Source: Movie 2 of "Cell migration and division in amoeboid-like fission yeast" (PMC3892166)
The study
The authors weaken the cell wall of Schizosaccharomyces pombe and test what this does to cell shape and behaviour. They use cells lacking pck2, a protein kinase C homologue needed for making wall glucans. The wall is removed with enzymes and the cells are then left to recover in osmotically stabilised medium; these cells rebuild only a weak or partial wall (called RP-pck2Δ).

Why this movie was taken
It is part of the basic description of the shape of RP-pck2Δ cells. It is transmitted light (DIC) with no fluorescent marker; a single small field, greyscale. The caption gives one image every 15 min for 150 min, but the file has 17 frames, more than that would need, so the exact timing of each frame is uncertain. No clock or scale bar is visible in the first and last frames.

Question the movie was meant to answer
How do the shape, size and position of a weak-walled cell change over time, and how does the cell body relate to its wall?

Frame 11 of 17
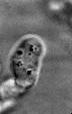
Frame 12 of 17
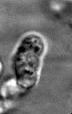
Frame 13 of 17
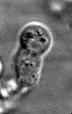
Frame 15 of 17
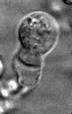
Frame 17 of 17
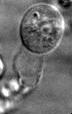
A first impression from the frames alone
The exit site is marked before the head balloons: the notch of frames 11–12 becomes the lip of the empty casing. Seen: a shallow notch appears on one flank by frame 11. It stays at nearly the same place relative to the base while the cell extends past it. In frames 13–15 it is the deepest part of the waist, and in frames 16–17 it lies where the casing meets the escaped body. The neck was therefore not created by the ballooning. Inference: a fixed material boundary (edge of stiff wall, crack or thickened rim) existed at least two frames before the surface yielded, so a wall defect or wall-age boundary predicts where the body leaves.

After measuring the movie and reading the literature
One neck edge shows before the cell escapes
In one weak-walled fission yeast cell, a small dent on one side appears 15-30 minutes before the front balloons and stays almost still until it becomes one edge of the empty wall left behind, but it appears as the new bulge starts, the other edge forms later, and no other filmed cell showed such a lead.

What cannot be tested comes first. This movie has no wall stain and no ring or polarity marker, so it cannot show why the neck forms where it does. Of five other movies opened, none shows a notch leading the escape.

In the single cell of this movie, a weak-walled fission yeast grows slowly into a stub, balloons at its far end and leaves its old wall behind as an empty cup. The first reader saw a dent on one flank before the ballooning and proposed that it already marked the exit.

The dent is real. The traced right flank has almost no concavity in frames 8-10 (0.2-0.3 px), 1.6 px in frames 11-12, and 4.4-7.4 px later; pixel noise changes this by about 0.05 px at frame 11. Relative to the basal cup it slides only about 1.7 rows and 1.4 px between frames 11 and 14, while the apex climbs 18 rows. In frames 16-17 it is where the casing meets the body. At 15 min per frame, matched to Fig. 1E, it leads the fast phase by 15-30 min.

The stronger claim, a mark that existed beforehand and predicts the exit, is not established. The lobe above the dent has already moved out by up to 4.7 px when the dent is first seen. Only one of the two edges is marked: the left lip forms at frame 13, 12 rows higher. A dark background line, present from frame 1, crosses the flank at the same row. The flank passed over it undented in frames 5-10, so it is probably a coincidence, but it is not excluded.

Elsewhere, a waist that stays nearly still and becomes a casing lip appears in 1 of 5 movies (Movie 5), with the protrusion already present and some frames untraceable. In that movie a rim gap precedes a later bud; it was not measured. In the enzyme-treated wild type, existing notches do not become the exit.

The source paper, the nearest known work, already describes extrusion through a hole with a neck at the initial protrusion site. Fig. 1E shows this cell but skips the dent's first frames; Figs 2 and 3 do not follow the neck. Spore outgrowth at a single wall rupture is a related case. What is left as new is a one-sided, two-step neck in one cell.

Best reading: a protrusion starts slowly, and the boundary between yielding and rigid wall shows on one side before the fast phase. The wall difference is inference; staining in many cells would be needed.

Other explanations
1) A wall defect or wall-age boundary existed before growth there and chose the exit. Needs wall staining before the bulge, in many cells: cannot be run. For: right edge leads by 15-30 min and hardly slides. Against: 1 of 2 edges marked, nothing reliable before frame 11, 0 of 5 other movies with a lead, s4 notches do not predict the exit (enzyme-treated, so a weak test). About 12%. 2) Outside feature pinning the wall: the background line crosses the flank at the notch; about 12% of the flank lies within 2 rows of it by chance. For: same row in every frame, present before the cell arrived. Against: the flank crossed it in frames 5-10, moving from about x 32 to 40, with no dent; subtracting the line's row profile changes nothing. Not excluded; about 12%. 3) Measurement artefact of rim contrast: ridge and outer-edge traces agree from frame 11 on and noise does not move it. Under 5%. 4) Actomyosin ring or septum: untestable here; a one-sided notch argues against a symmetric ring. Under 5%.

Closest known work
PMC3892166 (opened, source): nearest. Same hole-in-wall extrusion and neck at the initial protrusion site; left over as new is only that, in 1 cell, one edge of the neck is visible 15-30 min before the fast phase and the opposite edge forms later and higher. PMC12109108 (opened in passages, review): in fission yeast spores the polar cap settles where the outer spore wall ruptures and outgrowth starts there; differs in being a spore, polarity-driven, with no emptied casing. PMC9037949 (abstract only): Dictyostelium blebs suggested to start where the cortex ruptures; no cell wall. PMC3798282 (abstract only): model of local wall remodelling under turgor; no escape. Nine searches in open PubMed Central titles and abstracts found no tracking of a notch ahead of protoplast escape; this is a limited search.

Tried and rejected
Inner-edge trace: dropped, false notches of 1.5-3 px in frames 5-10. Outer edge at frame 10 (0.50 px, row 57): not counted as a precursor because it touches the dark line. Left flank: no early notch; its frame-15 trace leaves the wall below row 56. Top-left drift box after frame 12 and the streak box at frame 16: invalid, a large unrelated shift appears. Movie 5 trace: unreliable in frames 8-12 and 17-18. Earlier wording that all outward drift follows the wall below was too strong: the cup accounts for 1.9 of 4.2 px.

